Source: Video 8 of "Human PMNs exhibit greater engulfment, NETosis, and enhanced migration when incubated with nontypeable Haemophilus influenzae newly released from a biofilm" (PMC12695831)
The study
The authors incubate PMNs from healthy blood donors with three populations of NTHI (grown planktonically, taken from the medium above a biofilm, or newly released from a biofilm by an antibody) and compare how the PMNs behave, using three clinical isolates.

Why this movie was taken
Videos 7-9 cover strain 1728; by file order this one should be the bacteria from the medium over a biofilm ("NBfA"), but the file has no caption or label, so the population is not certain. Bacteria carry green FM 1-43 membrane stain and pHrodo Red, a dye described as fluorescing only in acidic surroundings such as a phagolysosome. They settled on glass for 30 min, then PMNs were added and imaging began at once. Single panel, transmitted light with red and green overlaid, 100x magnification. The text gives one image per 30 s and 20 min for this strain; the file's 21 frames do not match that, so the frame interval is uncertain. No clock or scale bar is visible.

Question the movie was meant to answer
What do PMNs do over time with these bacteria, in terms of uptake (red signal), NETosis (judged by visual loss of cell membrane integrity) and number of PMNs in the field?

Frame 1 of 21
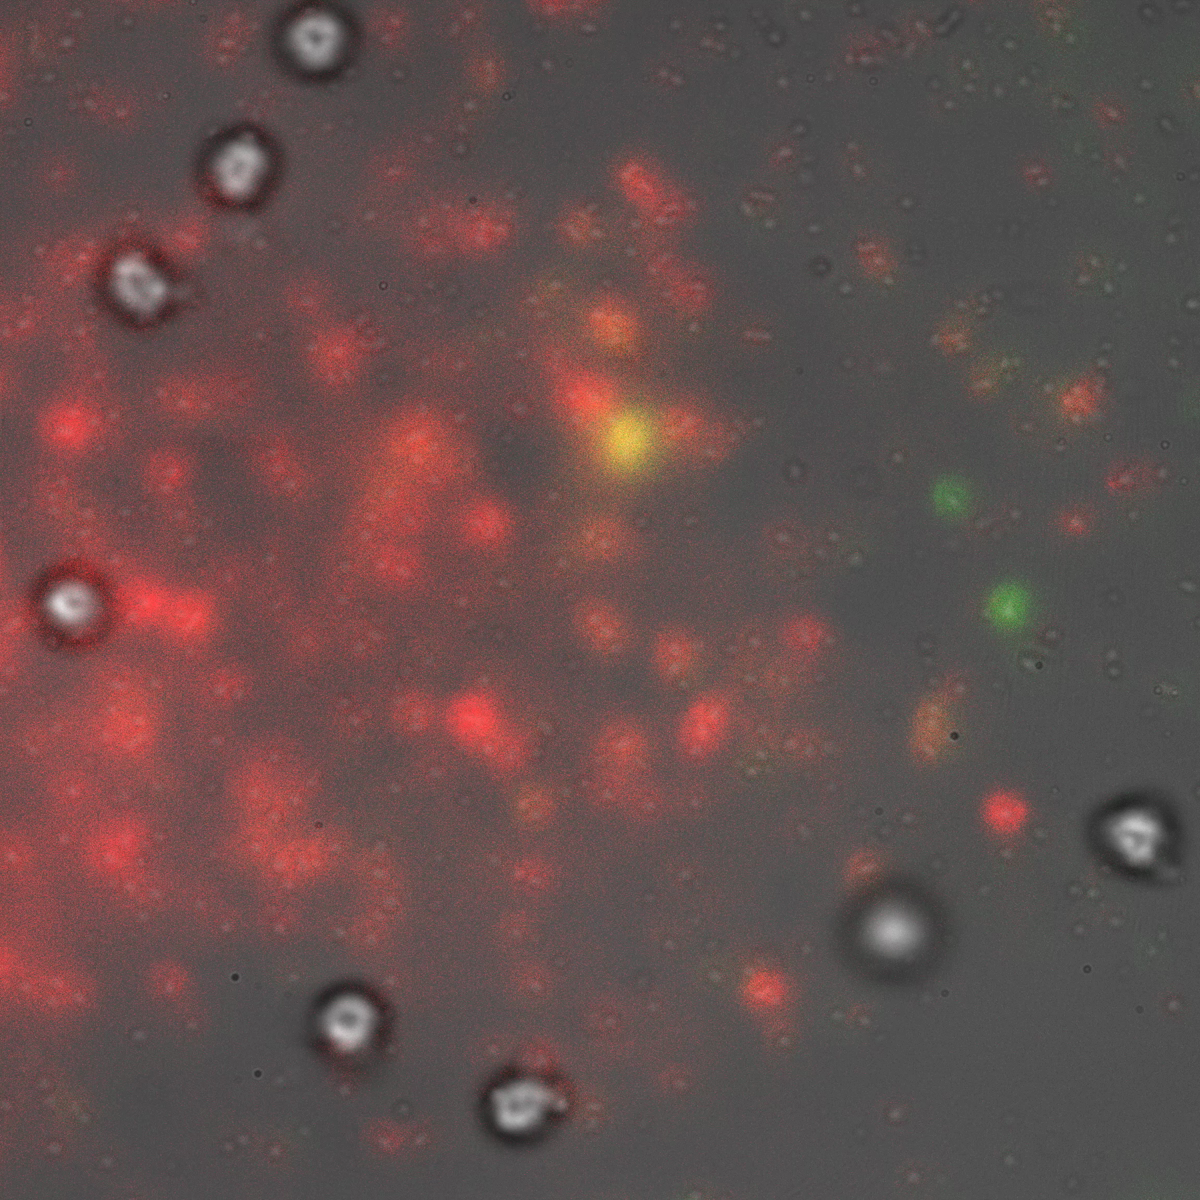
Human neutrophils have just been dropped onto glass carrying settled NTHI, and the movie asks whether they crawl to the bacteria, engulf them, or die and release NETs. Neutrophils normally sense bacterial products such as formyl peptides and complement fragments, polarise, crawl, and enclose prey in phagosomes that fuse with granules. From other work, the NADPH oxidase keeps the young neutrophil phagosome from acidifying; in human neutrophils that engulfed Candida it rose to about pH 9 for 20-30 min (PMC4401748), so acid-dependent pHrodo signal may lag behind uptake. NETosis would instead show as nuclear and granular contents losing their boundaries and the plasma membrane failing.

About eight neutrophils are visible, mostly round, refractile and sharply bounded, so their membranes look intact and they have barely spread. A few have a small protrusion at one edge, perhaps the first pseudopods. One smoother cell is out of focus and is probably still settling.

The bacteria lie as small particles and blurred clumps between the neutrophils. Many clumps already carry pHrodo signal although no neutrophil encloses them, so this signal alone cannot count as phagocytosis here; residual fluorescence at neutral pH or dense dye loading could explain it. FM 1-43 stands out in only a few bodies, one of them also pHrodo-positive. Uptake will have to be judged by bacteria moving into, and travelling with, a neutrophil.

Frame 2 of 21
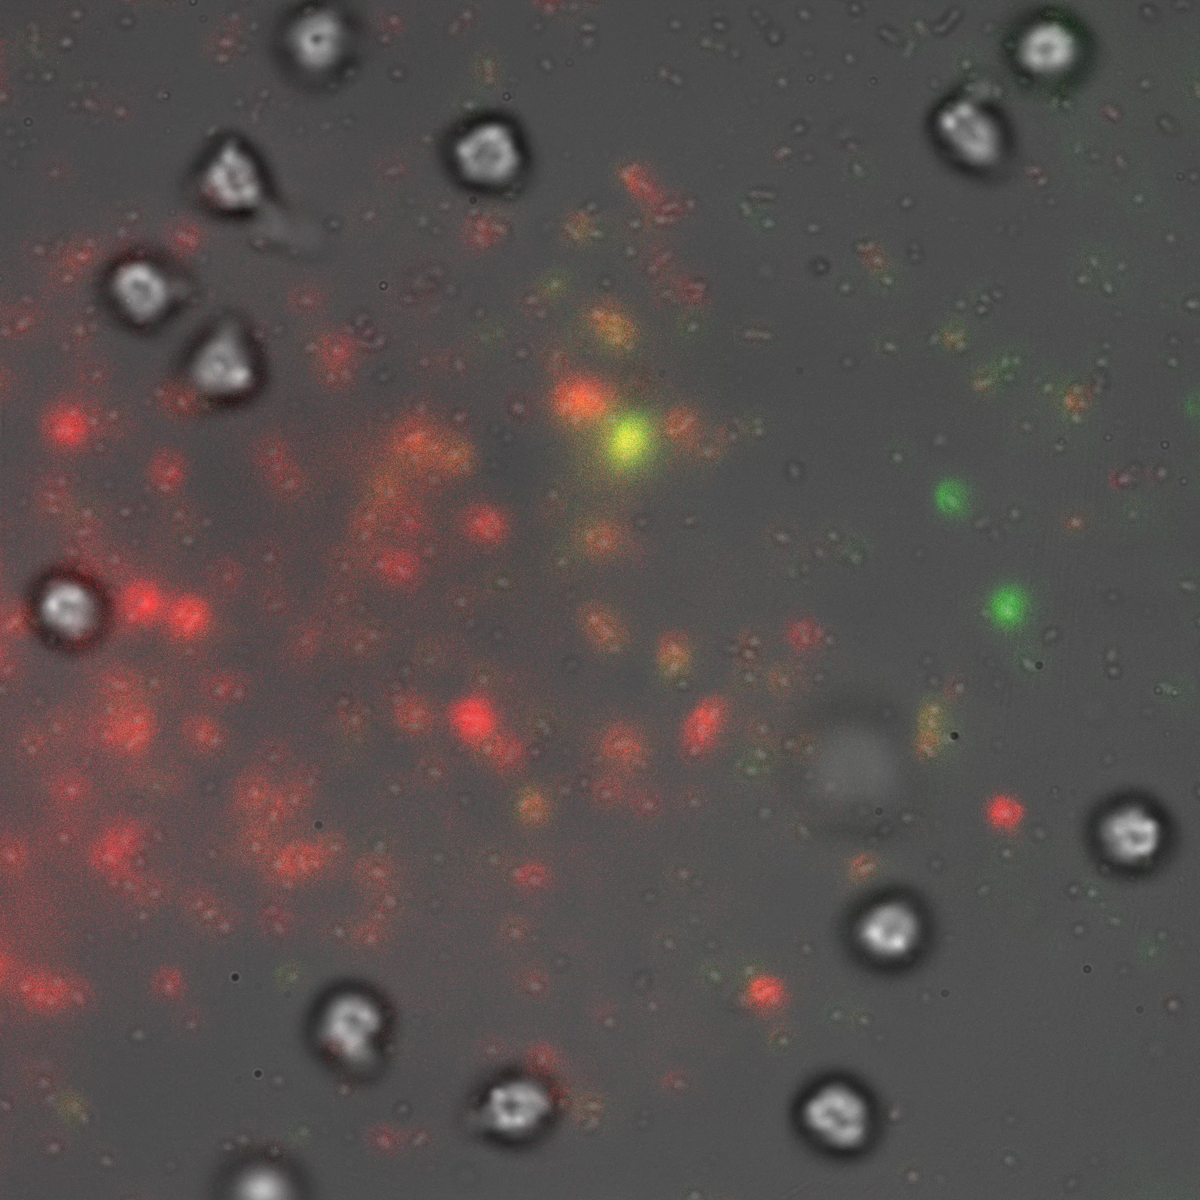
More neutrophils are sedimenting onto the bacterial layer, and the first are beginning to spread and polarise. The count rises from about eight to fourteen, and the previously defocused cell is now sharp and granular, supporting the idea that it was settling. The new pale body without a crisp rim is probably another cell above the glass; because it was absent before, a lysed neutrophil is less likely.

Near the upper-left group, one neutrophil has become pear-shaped and extends a thin, pale veil, probably an actin-driven lamella feeling across the glass, while a newcomer nearby is already triangular. Adhesion alone could trigger this, so it does not yet show chemotaxis.

The pHrodo-positive clumps stay mostly in place, including the pair beside the leftmost neutrophil, which remain outside it. Their haze has shrunk and individual bacteria look sharper, so the weaker signal probably reflects refocusing or bleaching rather than clearance. No uptake or membrane failure is evident.

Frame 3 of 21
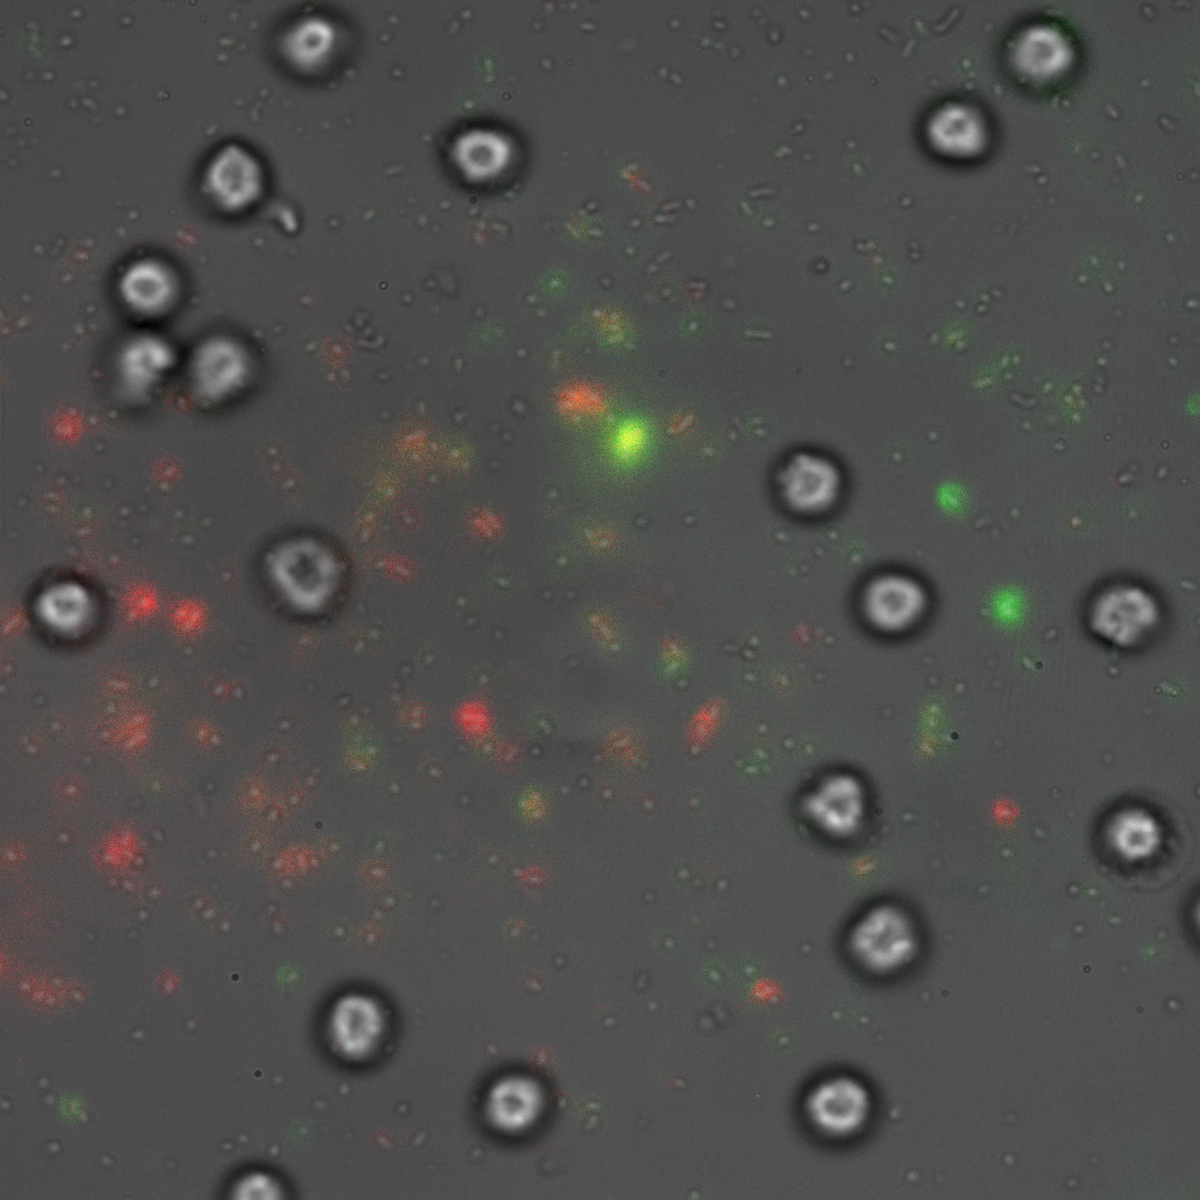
The system is still mainly in its settling phase: neutrophils keep landing faster than they respond to the bacteria. The count rises from 14 to about 20, with another at the edge, and the pale body noted earlier has probably become the crisp, granular neutrophil close by, which fits a landing cell rather than a lysed one.

Neutrophils already on the glass barely travel, and the triangular one has rounded up, so the early shapes were transient and not yet stable polarity. One neutrophil beside a pHrodo-positive clump now has a faint thin rim along one side, possibly a spreading lamella, but it has not approached the clump. The veil I called a lamella is now a small, compact curved body beside its cell, so it may be a short protrusion or a separate particle.

pHrodo on bacteria that stay in place outside cells roughly halves, while FM 1-43 on the same bacteria rises slightly. Refocusing should change both dyes, so the loss is probably specific to pHrodo: bleaching, dilution of loosely bound dye or less acidic surroundings fit, and clearance does not. No neutrophil clearly contains signal, and all outlines remain intact.

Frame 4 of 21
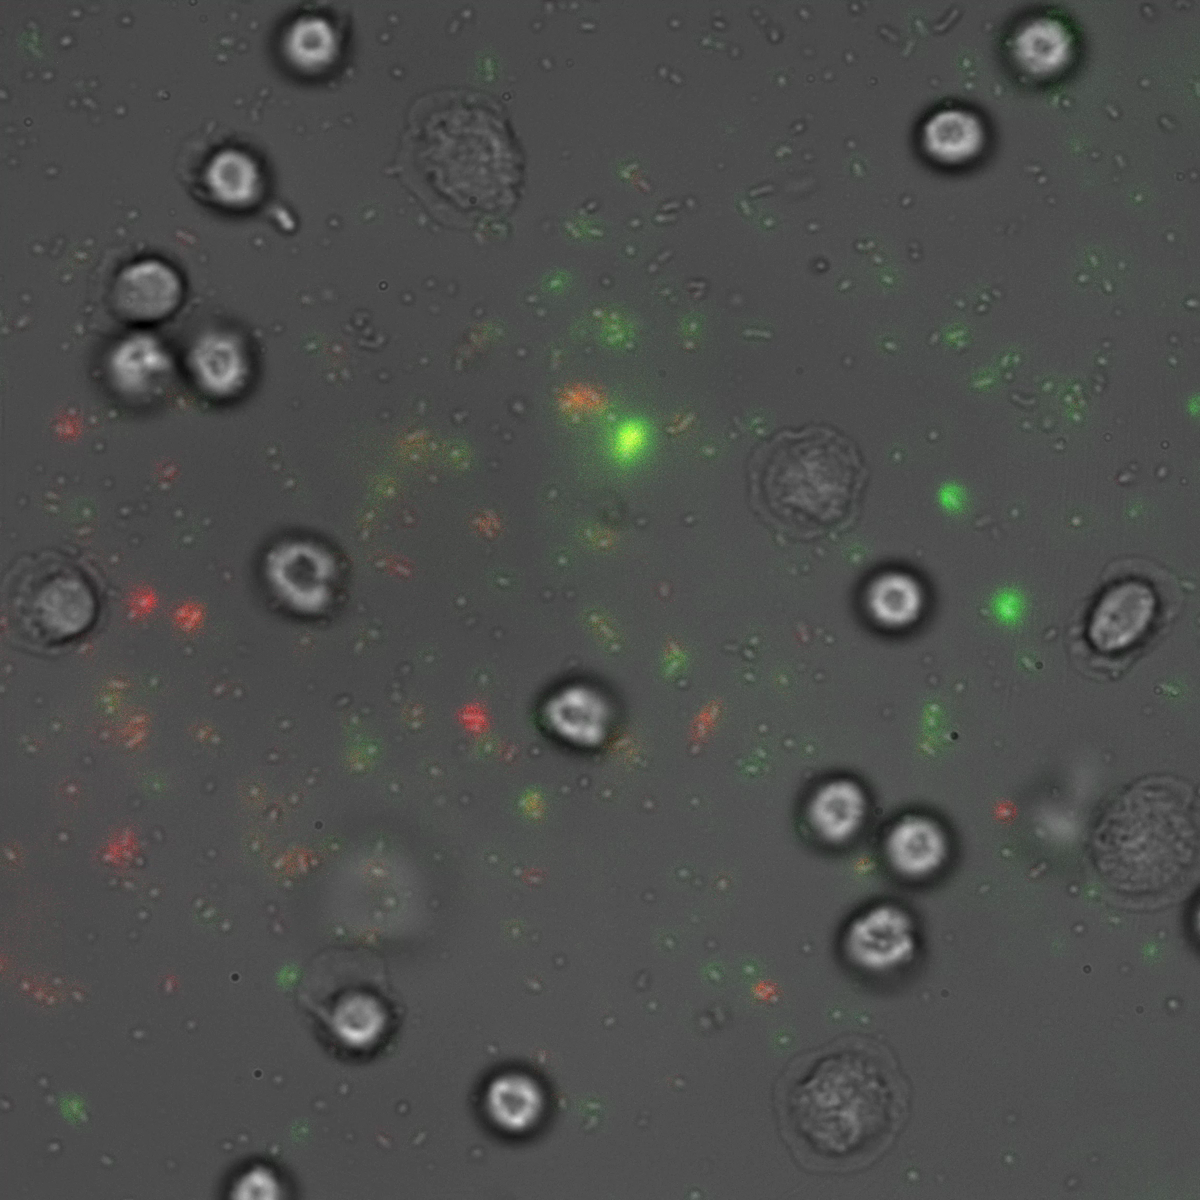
Neutrophils have switched from settling to spreading. Within one interval, four round, refractile cells have become broad, flat and granular, about twice their former width, each with a faint, smooth margin. Integrins gripping the glass, followed by actin polymerisation around the whole edge, would probably produce this shape, pushing out a granule-poor lamella as the cell body flattens. The leftmost cell and several others look like intermediates, with a compact body inside a thin veil. The earlier rim now reads as the start of spreading, since that cell has flattened.

Loss of refractility could also mark swelling or early membrane failure, but the intermediates and continuous outlines favour spreading; NETosis is not shown. Adhesion to glass, bacterial products or both could be the trigger.

Recruitment continues, with about 22 distinct cells, including two newcomers, and a blurred body probably still descending. A second, paler blur, absent one frame earlier, lies against the rightmost flattened neutrophil and is probably also arriving from above. The pHrodo-positive pair remains outside the leftmost neutrophil, and no uptake is clear.

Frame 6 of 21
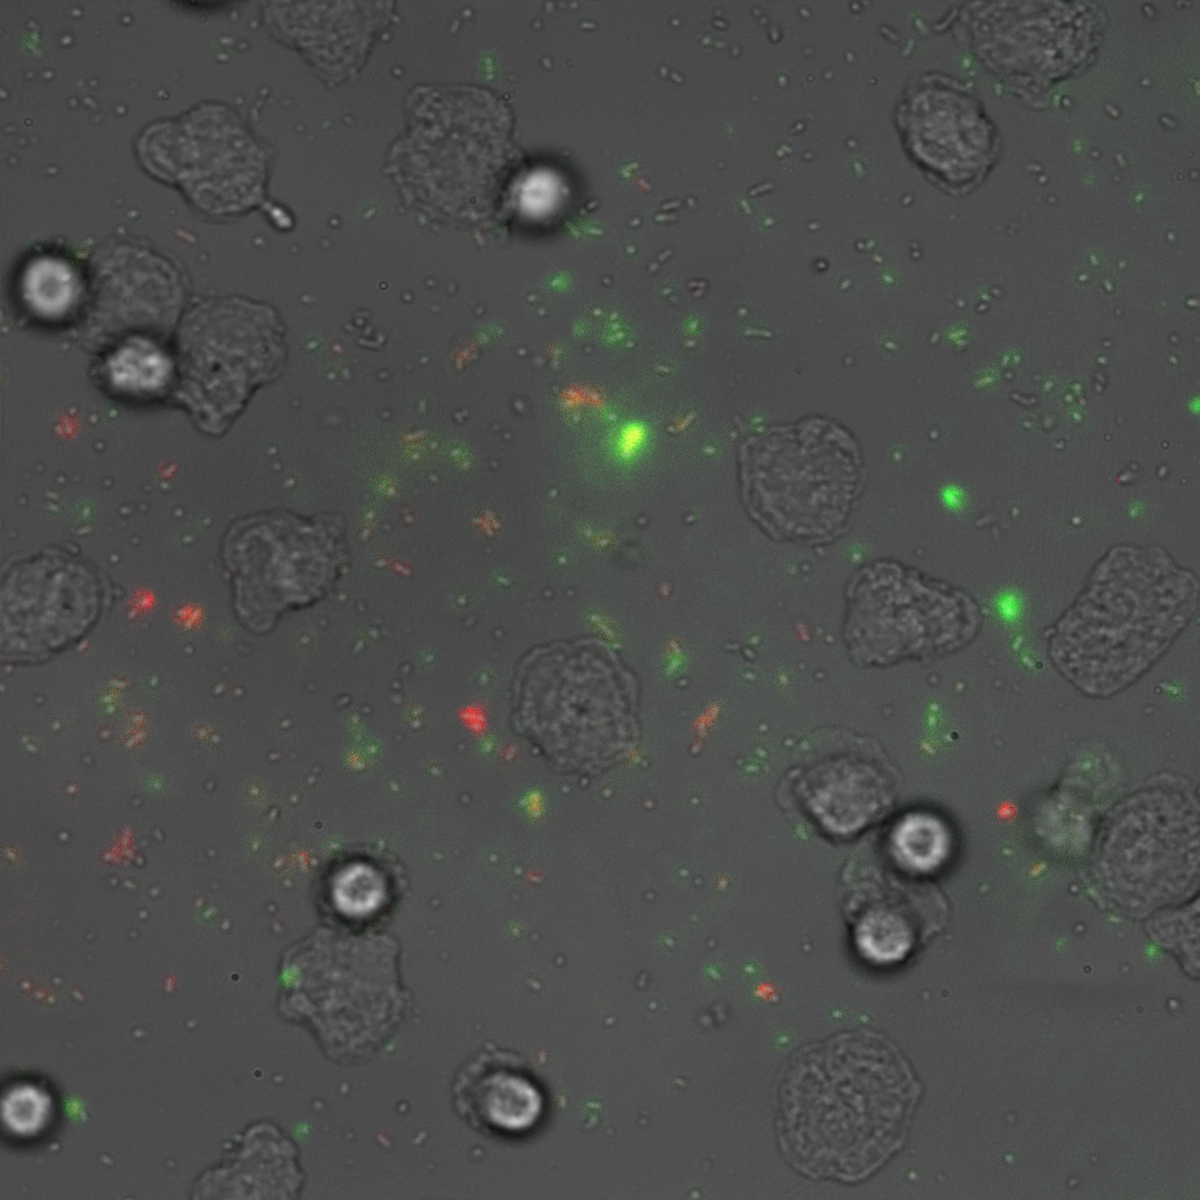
The neutrophils have now largely committed to spreading, and some are starting to break symmetry. About two-thirds are flat and granular, and in several a thin veil emerged around a compact body before the whole cell flattened. Intact margins support adhesion-driven actin extension over lysis. Newcomers, including the blurred body seen earlier, which landed round and refractile, bring the count to about 27.

Several outlines are now lobed or pointed, so local actin protrusion is probably overtaking uniform spreading. One triangular neutrophil points toward a bright FM 1-43 clump but has not reached it, so chemotaxis is only a guess. The curved body beside the upper-left neutrophil now joins it by a tapered neck, opposite a smooth lobe, favouring a tail-like attachment.

A lower neutrophil has spread onto a stationary FM 1-43 clump, which shows contact but not uptake. Beside the rightmost neutrophil, a pale two-lobed body with diffuse FM 1-43 has come into focus, possibly a damaged cell or membrane debris that settled there; NETosis is not shown.

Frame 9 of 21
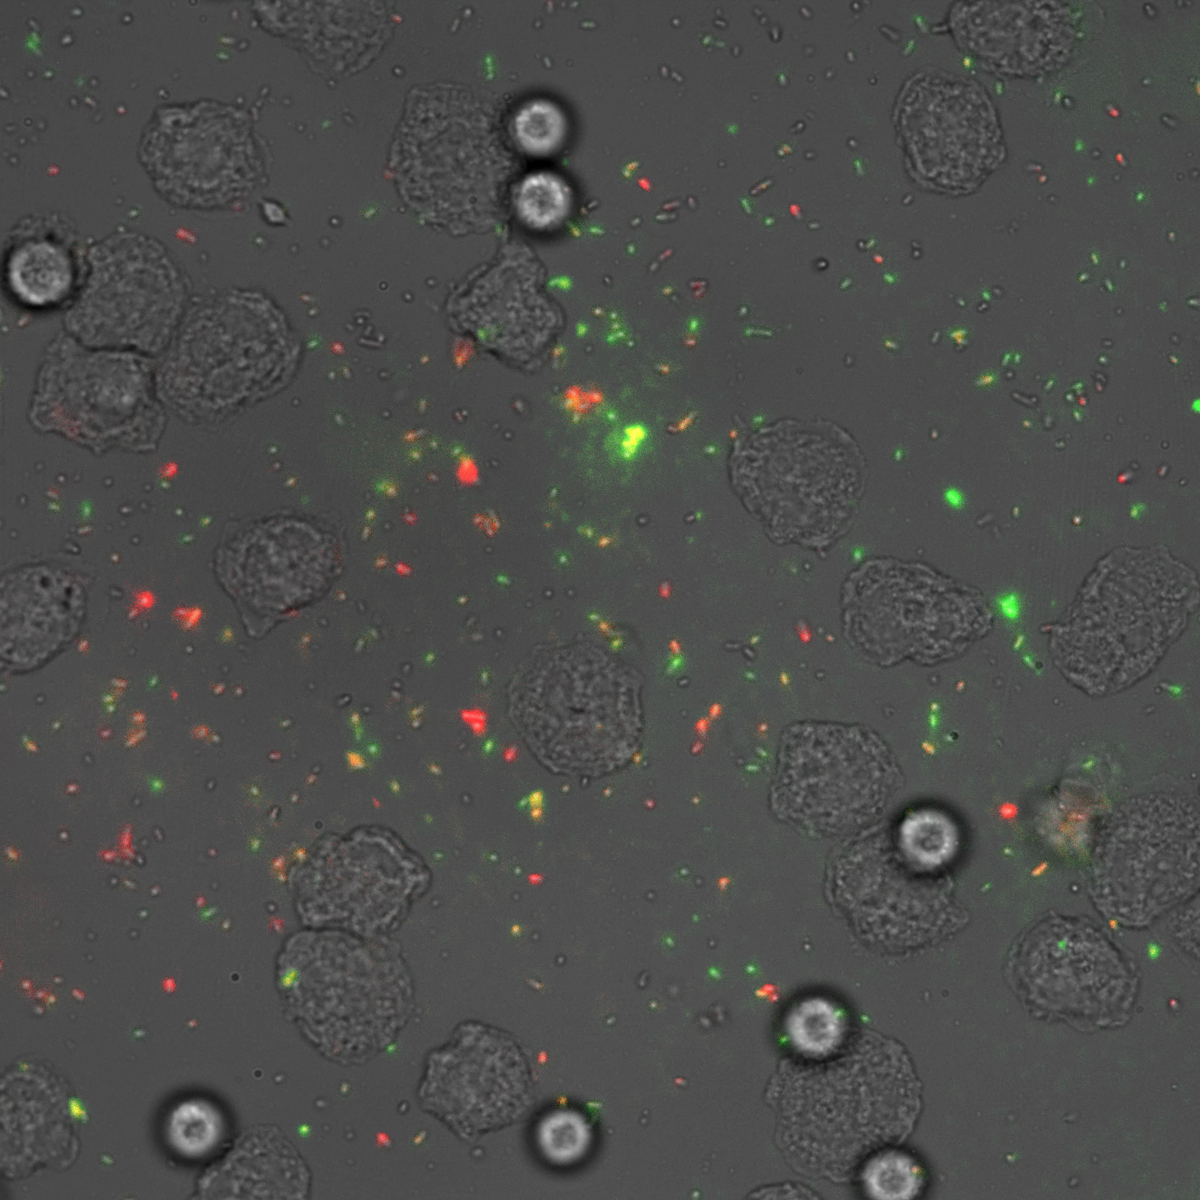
The neutrophils keep spreading at uneven speeds, and this is bringing them onto the bacteria. About 35 are present. Some newcomers flatten within two intervals, while eight cells, several of which landed in frames 6-8, are still round. One near the upper group stays round for two frames, then flattens into a lobed cell overlapping FM 1-43-positive bacteria, with a pHrodo-positive clump at its edge. In the left cluster, a neutrophil spreads onto a stationary pHrodo-positive clump, which stays compact until frame 8 and then becomes a faint, dispersed patch within the cell's outline, with most of its signal gone. This is the first plausible uptake: a non-acidic young phagosome could dim pHrodo, but the clump could instead be broken up or trapped underneath.

The upper-left neutrophil draws into a rounder, flat shape and leaves its tail-like body on the glass, probably because adhesion outlasted the thinning membrane neck. The triangular cell's tip now nearly touches its FM 1-43 clump.

pHrodo on extracellular bacteria at least doubles while FM 1-43 gains less, so sharper focus is not the whole cause; the recovery argues against lasting bleaching, and dye binding or local acidification could add to it. A round, strongly pHrodo-positive particle also arrives away from any cell. The same caution applies to pHrodo appearing in the pale, two-lobed body. Spread cells keep continuous margins, so NETosis is not shown.

